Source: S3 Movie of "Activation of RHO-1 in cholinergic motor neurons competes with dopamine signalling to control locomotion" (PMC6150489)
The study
The authors express a constitutively active form of the small GTPase RHO-1 (G14V) in cholinergic neurons of C. elegans from the unc-17 promoter (nRHO-1*), and test how this interacts with dopamine signalling in the control of locomotion. DAT-1 is the transporter that takes dopamine back up from the extracellular space.

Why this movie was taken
It is the representative example of the double strain nRHO-1*;dat-1(ok157), which carries active RHO-1 and a deletion allele of dat-1. Companion movies show wild type, nRHO-1* alone and dat-1(ok157) alone. One worm is seen on an agar plate in transmitted light, in a single panel, with no fluorescent marker. For the paper's curvature measurements, one-day-old adults were followed singly for 5 min on plates with a bacterial lawn, after 30 min of acclimatization; it is not stated that this clip comes from those recordings. Frame interval, playback speed and scale are not given.

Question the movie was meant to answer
How does a worm with active RHO-1 in cholinergic neurons but no functional DAT-1 move, and what is its body posture as it crawls?

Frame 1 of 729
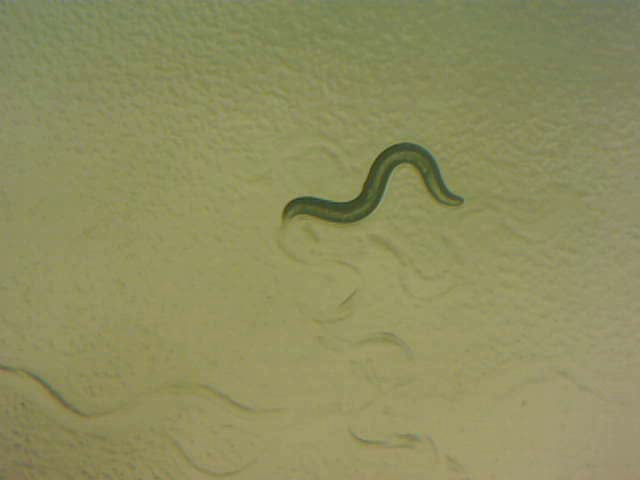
The subject is one *C. elegans*, whose crawling wave comes from cholinergic motor neurons exciting body-wall muscle on one side while GABAergic neurons relax the opposite side. Worms crawl lying on their side, so these bends are dorsal and ventral. From other work, active RHO-1 in cholinergic neurons increases acetylcholine release, partly by blocking the diacylglycerol kinase DGK-1, and gives exaggerated, loopy bends. Dopamine normally slows worms on food, partly through DOP-3 receptors on motor neurons that restrain acetylcholine release. Without DAT-1, dopamine should linger outside cells, so the double strain tests whether this extra dopamine signal modifies the RHO-1-driven posture.

The worm now holds an organised wave: a deep bend in one half of the body, an opposite bend near mid-body, and a shallower stretch ending in a sharp hook at the thin, pale tip. That tapered tip is probably the tail and the blunter end the head, which would put the deepest bend anteriorly. A strongly curved groove leads away from the tail tip, consistent with forward crawling along a winding path, but a single frame cannot confirm direction or speed. The longer, shallower grooves elsewhere may be older or another worm's. Whether this bend depth is unusual needs the companion strains.

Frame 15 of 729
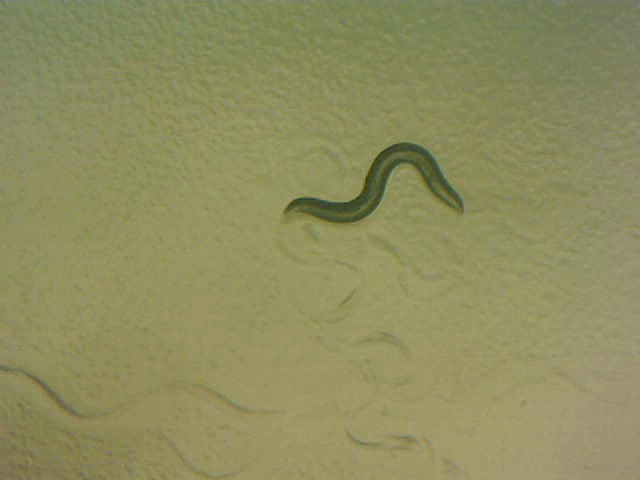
The worm is moving its head while the trunk stays almost still, so this is a head swing rather than a crawling stroke. At first the blunt end flexed opposite to the deep bend behind it. That flexure unwinds, mostly in the second half of the interval, and the tip turns toward the concave side of the deep bend. The deep bend and its mid-body partner hold their place and depth, so no wave has visibly travelled backward. The thin end shifts only slightly, its hook a little shallower. A blunt end that swings independently strengthens its identification as the head.

In *C. elegans*, head and neck muscles are driven by their own motor neurons, including the cholinergic RMD and SMD classes, so the head can move while the trunk holds a posture. The *unc-17* promoter should express active RHO-1 in these too. This may be a pause or slow crawling, but pauses also occur in normal worms, so neither dopamine nor RHO-1 can be credited yet.

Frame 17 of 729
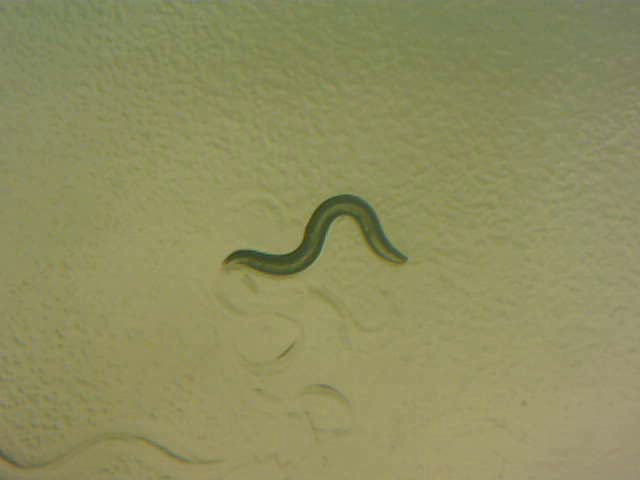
The worm swings its head back the other way while its trunk stays put, so the head and neck motor circuit is still acting largely apart from the crawling wave. The head tip, which had turned toward the concave side of the deep bend, now flexes outward again. The deep bend and its mid-body partner keep their shape and their position against the grooves. The worm's large apparent displacement is the plate being moved, because the grooves shift with it, so it should not be counted as crawling. The pale streak inside the blunt end fits the clear pharyngeal region, further supporting its identity as the head.

The alternation probably reflects dorsal and ventral neck muscles being excited in turn by motor neurons such as SMD and RMD. Head muscle is therefore still responsive while the trunk wave is stalled or very slow. Moving the plate could itself be a mechanical stimulus, but no reversal is evident, and one head swing cannot separate a genotype effect from ordinary pausing.

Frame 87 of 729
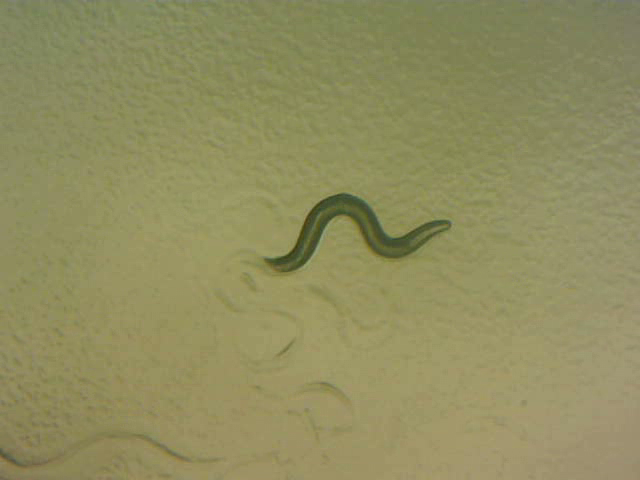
The worm now crawls slowly forward, confirming that the blunt end is the head and leads. Against unmoving grooves, the bends stay nearly fixed on the agar while the body slides through them and the tail follows, leaving a fresh track. The worm gains roughly a fifth of a body length. Along the body, the formerly anterior deep bend now lies near mid-body and its partner is nearing the tail, so the wave is travelling backward with little loss of depth.

A new opposite bend is built behind the head: the head curls to that side three times (around frames 27, 51 and 73), partly relaxing between curls, while the neck keeps more curvature, and then the head extends. Repeated head swings thus ride on one slower body bend. In wild-type worms, similar head casts are driven by SMD motor neurons and nested within the slower crawling cycle (PMC7014571), so the swings alone need not reflect either mutation. Forward B-type cholinergic motor neurons probably pass the bend on by sensing curvature in front of them.

The earlier stillness was therefore a brief pause or very slow crawling, not paralysis. Dopamine excess, if present, leaves this wave working; whether it alters depth or speed needs the companion strains.

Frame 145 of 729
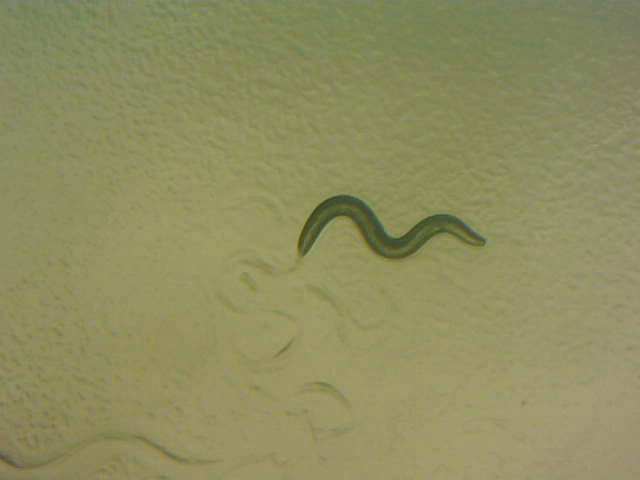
The worm keeps crawling forward at about its earlier pace per frame, advancing roughly a sixth of its length, and its wave moves tailward as a whole. The deep bend that lay near mid-body now occupies the posterior third and the bend behind the head has reached mid-body, both still pinned to the agar. The bend at the tail has slipped off the end as a new one forms behind the head, so the body keeps a similar number of bends.

The neck builds the new bend in steps: it curls sharply to one side, partly straightens, curls the same way again, then extends. Head motor neurons such as SMD and RMD probably drive these quick flexions on top of the slower trunk wave.

This newest bend is so far shallower than the deep one now passing rearward. Bend depth therefore varies within one worm, and the single early deep bend should not be taken as its typical posture. The variation could reflect steering, or a bend still growing, rather than genotype.

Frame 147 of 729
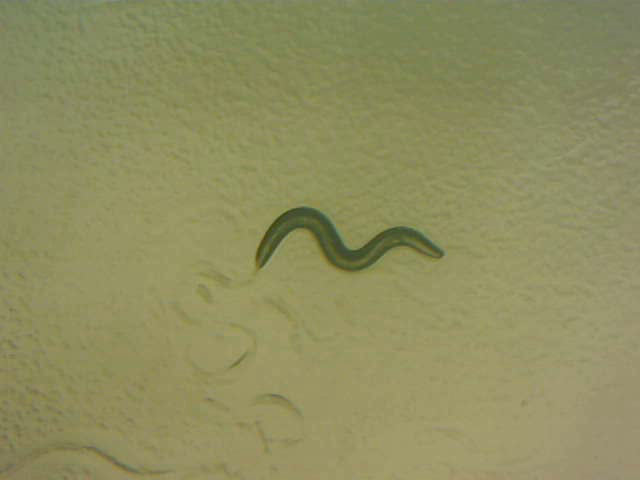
The worm keeps essentially the same posture over these two frames. Its large apparent jump is the plate being moved again, since the grooves shift with the body by nearly the same amount. Relative to the grooves, any forward gain is at most a percent or so of body length. That fits the slow crawl seen before but is too small to measure.

The deep posterior bend, its mid-body partner and the shallower bend behind the head all keep their depth, and the head stays extended without a new swing. Muscle activity along the trunk is therefore probably holding the existing pattern, with the wave advancing too little to show. The plate movement brings no visible recoil or reversal, although two frames are too few to judge a touch or vibration response. Nothing here adds evidence about dopamine or RHO-1.

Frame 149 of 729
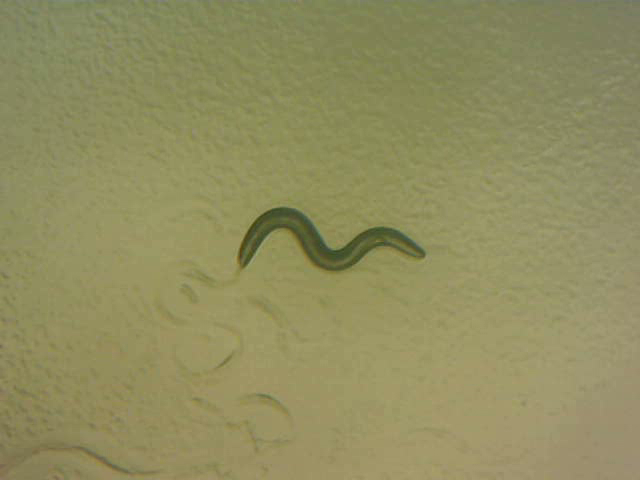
The worm holds its crawling posture almost unchanged while the plate is moved again. The grooves nearest the body shift by about the same amount as the worm, leaving no displacement along the agar that can be measured in either direction. The deep posterior bend, the opposite mid-body bend and the shallower bend behind the head keep their depth and their places along the body. The head stays extended without a new swing.

Body-wall muscle is probably still holding this alternating dorsal and ventral pattern, with the wave advancing too little to see in so few frames. The worm again shows no recoil, deepened bend or switch to a reversal as its plate moves. That fits continued slow forward crawling, but a brief pause is equally possible. This posture is the previous one carried forward, so it adds no independent evidence about bend depth in the double strain.

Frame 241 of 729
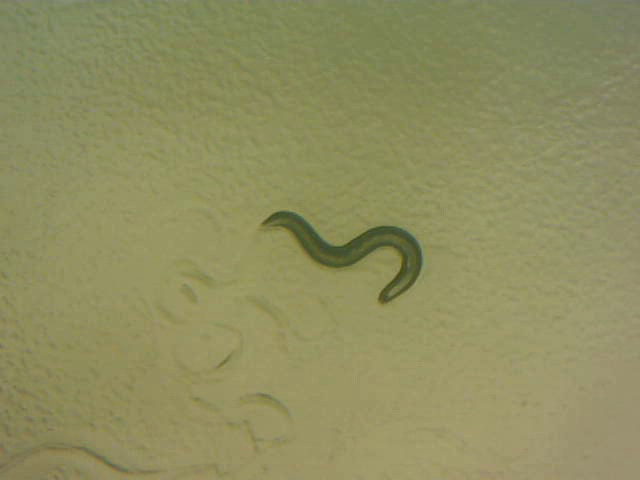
The worm resumes forward crawling, then nearly stalls as its neck builds a very deep bend. The tail follows the body's path by roughly a fifth of a body length, mostly in the first two-thirds. In the last third it barely moves while the head keeps swinging, as in the opening pause.

The shallow bend behind the head deepens until the head points back alongside the trunk, while the older deep bend slides off toward the tail. This supports the earlier idea that the bend was shallow because it was still growing. It again grows in steps: the neck curls, partly straightens, curls harder to the same side, then partly relaxes. Head and neck motor neurons probably add repeated excitation on one side before the bend is passed back.

Deep bends thus recur, compatible with persisting RHO-1-driven excitation, but a steering turn would look similar. Only companion strains can show whether loss of DAT-1 changes this posture.

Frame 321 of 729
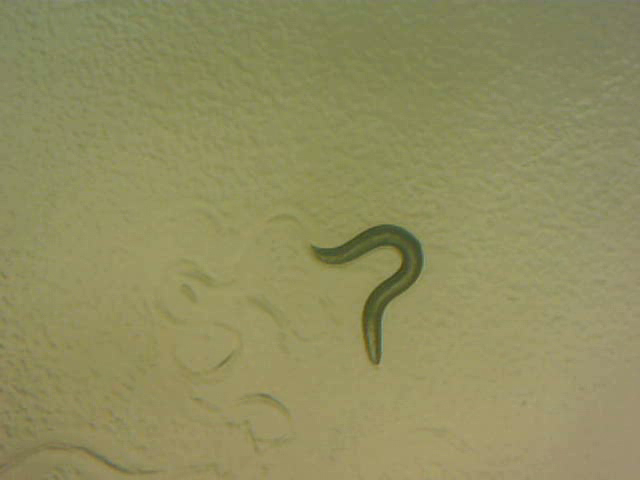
The worm leaves its near-stall and crawls forward about a quarter of its body length. The tail barely moves at first, then follows steadily and leaves a fresh groove. The deep neck bend stays pinned to the agar at almost full depth as the body slides through it, so it now lies around mid-body. Trunk motor neurons and muscle are thus passing on a very deep bend, not just forming one at the head.

The head first curls a little further to the same side, then swings over and flexes the other way three times (around frames 275, 293 and 307), partly straightening between flexions before it extends. Motor neurons on the opposite side have probably taken over, starting a shallower counterbend in the same pulsed way as the earlier bends. This switch keeps the worm from closing into a loop, but the unequal bends leave it heading roughly at a right angle to its earlier course. That favours steering as part of the explanation for the bend's depth, without excluding exaggerated cholinergic drive from active RHO-1.

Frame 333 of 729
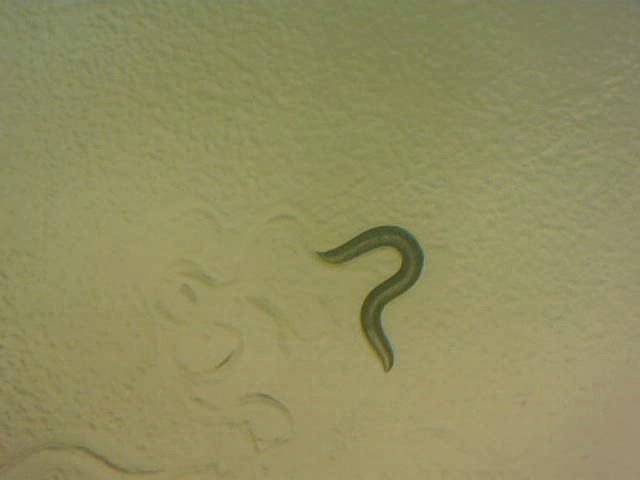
The worm deepens the counterbend behind its head while creeping forward, so its neck is probably still receiving stronger excitation on the side opposite the deep bend. The head first curls further into the counterbend, mostly in the first half of the interval, then extends, with its tip easing slightly back at the end. This is one more pulse in the stepwise building of the counterbend. Bends on both sides of the body have now been built this way, so neck motor neurons on either side can probably produce it.

The tail advances only a few percent of body length and its terminal hook flattens, while the deep mid-body bend stays pinned to the agar at nearly full depth. The trunk wave is therefore moving slowly beneath the quicker head movement.

The shallow counterbend noted before was still growing, and its deepening now partly offsets the sharp turn. Its depth cannot yet be attributed to active RHO-1 or to the loss of DAT-1.

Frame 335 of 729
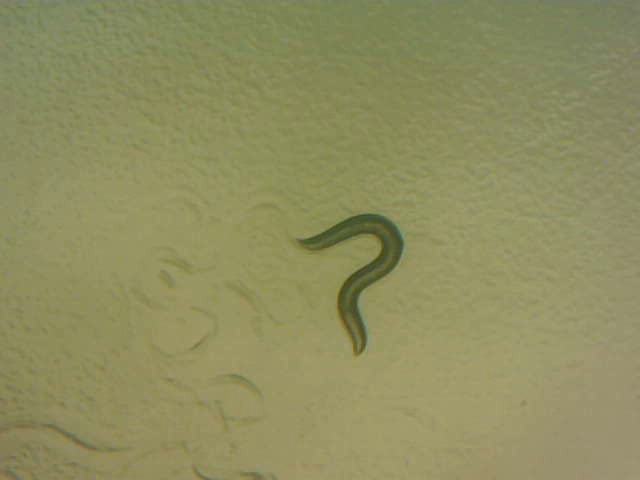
The worm shows no clear crawling step or head swing over these two frames; it holds its posture while the plate is moved once more. Its tail and deep mid-body bend shift about as far as the grooves beside them, and its head about as far as the grooves level with it, leaving no measurable gain along the agar.

The counterbend behind the head looks slightly sharper, with the head angled a little more toward the deep-bend side. The grooves are also displaced unevenly across the field, so skew from moving the plate during image capture could produce this. It should not be read as new neck-muscle contraction.

Trunk muscle is probably still holding the existing dorsal-ventral pattern. As in earlier plate movements, no recoil or reversal appears, though the interval is too short to judge mechanosensory responsiveness or add evidence about active RHO-1 or loss of DAT-1.

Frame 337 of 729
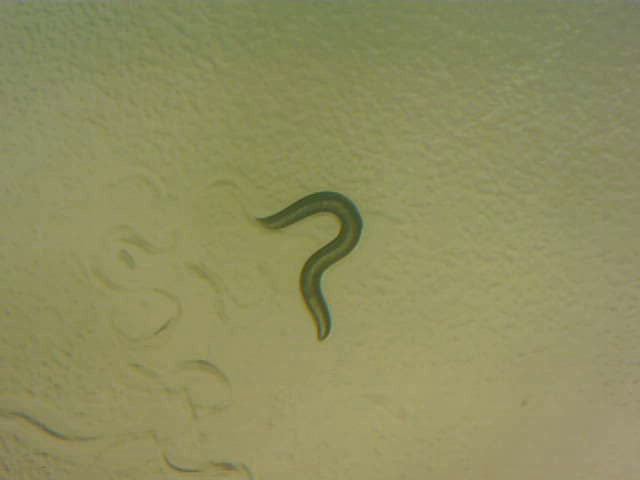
The worm is still holding its posture, with no measurable crawling or head swing, while its plate continues to be moved. Its tail and deep mid-body bend shift with the grooves at their level, and its head shifts with those at head level, so it gains no visible distance along the agar.

The counterbend behind the head looks slightly more open again, and the body a little longer from deep bend to head. The grooves separate in the same way, so this is the earlier image skew easing. It supports the previous reading that the brief sharpening was not a neck-muscle contraction.

Body-wall muscle on alternating sides is probably still maintaining the bends, either in a short pause or in crawling too slow to register over two frames. The worm shows no recoil or reversal, and the unchanged posture adds no new evidence about active RHO-1 or loss of DAT-1.

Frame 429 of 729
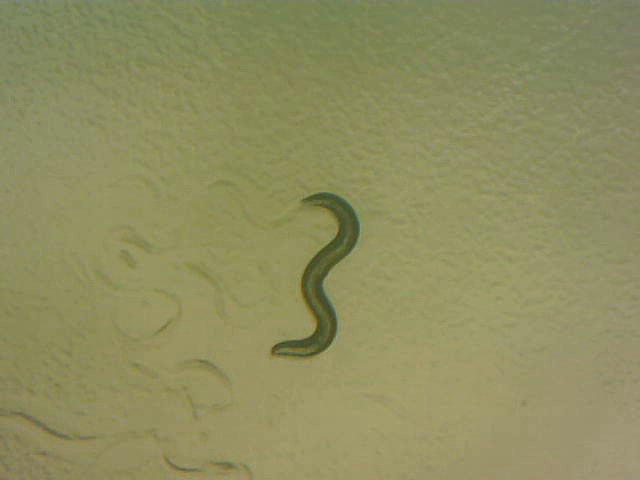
The worm is crawling forward again, so its stillness during the plate movement was a short pause or very slow progress. Its tail advances about a fifth of a body length along its own track, slowing slightly late on, over agar that now stays put. The deep bend stays pinned while the body slides through it and now lies in the posterior third; the shallower counterbend has reached mid-body.

The head curls to the deep-bend side four times (around frames 355, 373, 397 and 419), giving back part of each curl before the next, while the neck accumulates a bend a little past a right angle and the head then begins to extend. This is the same stepwise building as before, with the first relaxation the clearest and the later ones smaller. Motor neurons on that side have probably taken over again, pulsing the head on top of a slower neck bend.

Following the bends in order, the deepest ones have fallen on the same side of the body. This suggests a dorsal-ventral bias in excitation, perhaps steering, whereas stronger acetylcholine release alone might deepen both sides. Too few bends have passed to separate these.

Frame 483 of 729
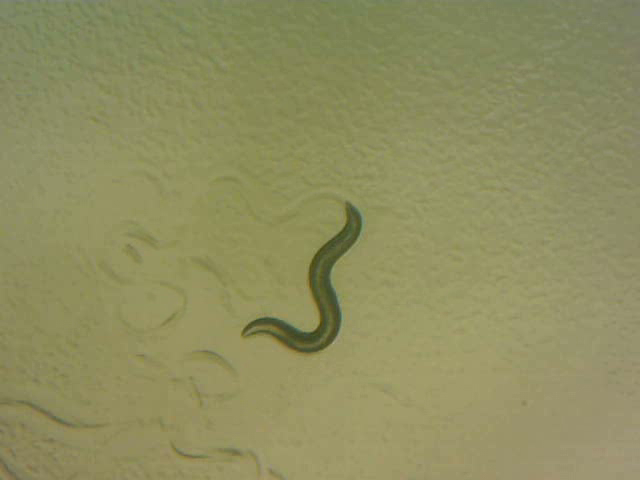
The worm finishes the new bend behind its head and begins the opposite one while crawling steadily forward. The neck first curls further to the deep-bend side, taking the bend from about 110 to about 140 degrees, then the head extends. Its tip flexes slightly the other way around frame 461, eases back around 469, and then flexes more strongly to that side by the end, probably as motor neurons on the opposite side take over in pulses. This repeats the earlier sequence of curl, extension and switch.

The tail follows the track by roughly a sixth of a body length, after allowing for a small plate shift late on. The new bend stays pinned while the body slides through it, and the old deep bend is leaving by the tail. The counterbend, now behind mid-body, has opened somewhat, so trunk muscle does not preserve depth equally for every bend.

The new bend again makes its side the deeper one, strengthening the dorsal-ventral asymmetry noted before. Steering, exaggerated cholinergic drive, or both could produce it; loss of DAT-1 cannot be judged here.

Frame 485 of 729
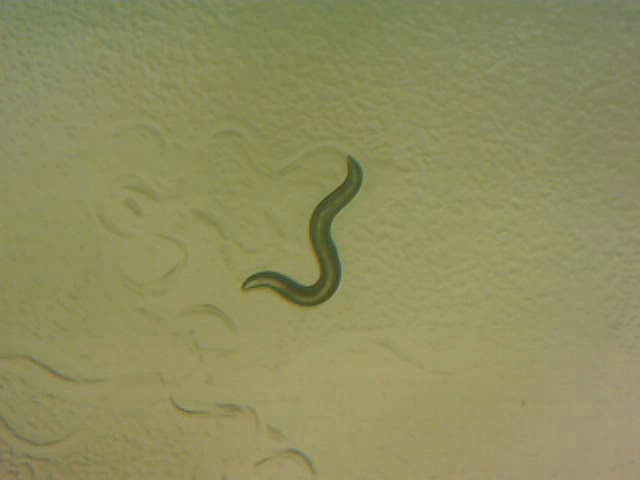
The worm holds its crawling posture while its plate is moved again, with no measurable step along the agar. The head, trunk and tail shift about as far as the grooves beside them, and the tail tip still meets the end of its own fresh track, so the body has neither slid forward nor backed up visibly.

The deep bend behind the head, the more open counterbend behind mid-body and the tail hook keep their depth and order. The head tip stays slightly flexed to the side opposite the deep bend but curls no further, so the start of the next counterbend is neither advanced nor withdrawn. Neck and trunk muscles are probably maintaining the existing dorsal-ventral pattern, in crawling too slow to register over two frames or in a brief pause. No recoil or reversal is evident, and the unchanged posture adds nothing about active RHO-1 or loss of DAT-1.

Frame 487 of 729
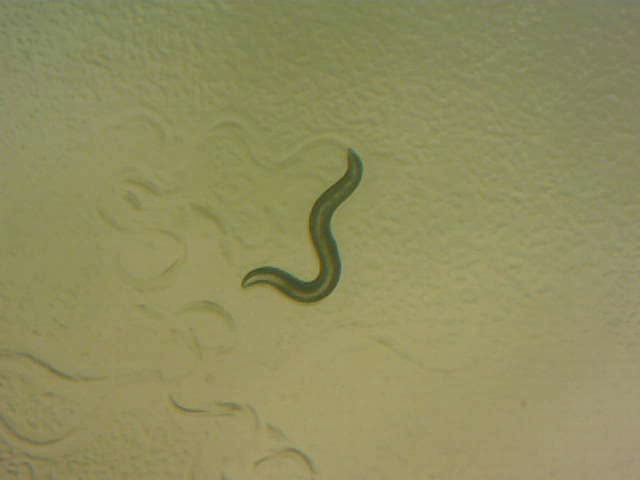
The worm still holds its crawling posture, with no measurable step along the agar or clear head swing over these two frames. Its tail tip stays at the end of its own fresh track, and its head shifts about as far as the grooves at head level, so neither forward crawling nor a reversal can be detected.

The body looks slightly longer from head to tail, but the grooves beside it separate in the same way. This is the image skew seen in earlier plate movements rather than relaxation of body-wall muscle. The head tip remains flexed to the side opposite the deep bend, perhaps a trace more, but too little to say that motor neurons on that side have advanced the next counterbend.

Trunk muscle is probably still maintaining the same alternating bends. The unchanged posture adds nothing about active RHO-1 or loss of DAT-1.

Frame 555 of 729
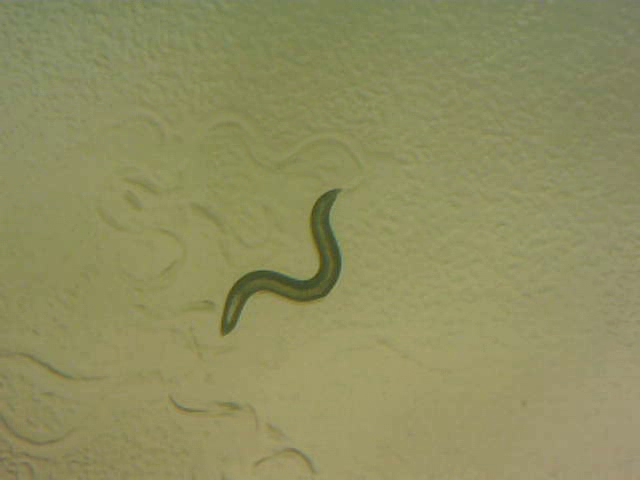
The worm builds the counterbend behind its head while crawling steadily forward, so the preceding stillness was a brief pause or progress too slow to detect. The tail follows the track by about a fifth of a body length, leaving a fresh groove on unmoving agar. The deep bend stays pinned and now lies around mid-body, turning the body through about 125 degrees, only a little less than at its deepest.

The head curls repeatedly to the counterbend side (around frames 491, 511 and 533, with another beginning at the end) and extends almost straight between curls, while the neck keeps more curvature each time. Head motor neurons such as SMD and RMD probably add these quick pulses to a slower bend that neck and trunk circuits retain.

Including the final head flexion, the counterbend now approaches a right angle. At its tightest point it is bent about as sharply as the deep bend, but it spans less of the body and so turns it roughly 35 degrees less. The side-to-side difference therefore persists, and lies more in how long a bend runs than in how tightly muscle can bend the body. Tight bends on both sides are compatible with RHO-1-driven acetylcholine release, but any effect of losing DAT-1 needs the companion strains.

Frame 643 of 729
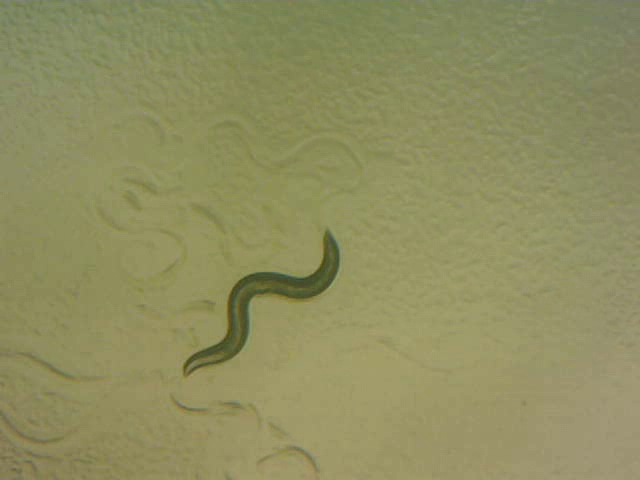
The worm passes its counterbend back to mid-body and starts the next bend on the opposite side, while crawling steadily forward by rather more than a fifth of its length. The head first curls once more to the counterbend side, taking that bend briefly to nearly 120 degrees. It then swings across and hooks toward the deep-bend side three times (around frames 593, 609 and 629), relaxing between hooks. By the end the last hook has relaxed and the tip eases back, but the neck keeps a moderate new bend. Head motor neurons probably lead this switch of sides in pulses, while slower neck and trunk circuits retain part of each flexion.

The counterbend settles at about 100 degrees as the body slides through it, deeper than the earlier counterbend was at the same place. The older deep bend, now near the tail, still turned the body slightly more while whole, so the side-to-side difference has narrowed without reversing, and the worm holds a straighter overall course. This fits steering that varies from bend to bend on top of a possible dorsal-ventral bias. Propagation remains orderly despite active RHO-1; what loss of DAT-1 contributes still needs the companion strains.

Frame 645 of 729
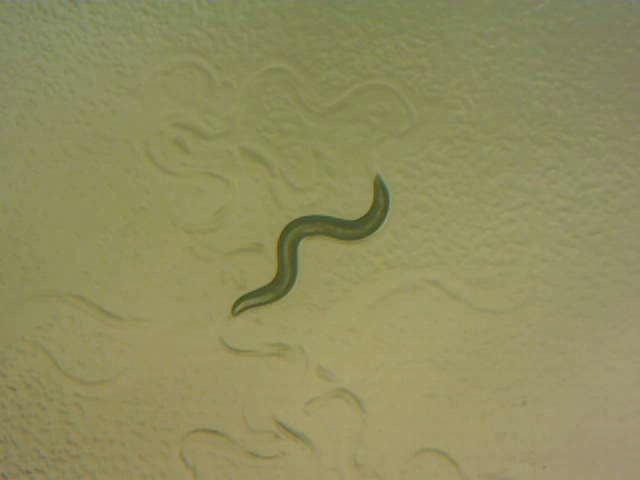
The worm keeps its crawling posture while its plate is moved again, with no measurable step along the agar. Its head shifts with the groove just ahead of it, and its tail shifts with the track it has left behind. The body looks slightly shorter from head to tail, but the grooves at those levels close up similarly, so this is the earlier image skew rather than muscle contraction.

The old deep bend near the tail, the nearly right-angled mid-body counterbend and the moderate new bend behind the head keep their order and approximate depth. The head tip stays slightly eased back and makes no new swing. Trunk and neck muscles are probably still holding this dorsal-ventral pattern, either in a brief pause or in crawling too slow to register over two frames. No recoil or reversal is visible, and the carried-over posture adds nothing about active RHO-1 or loss of DAT-1.

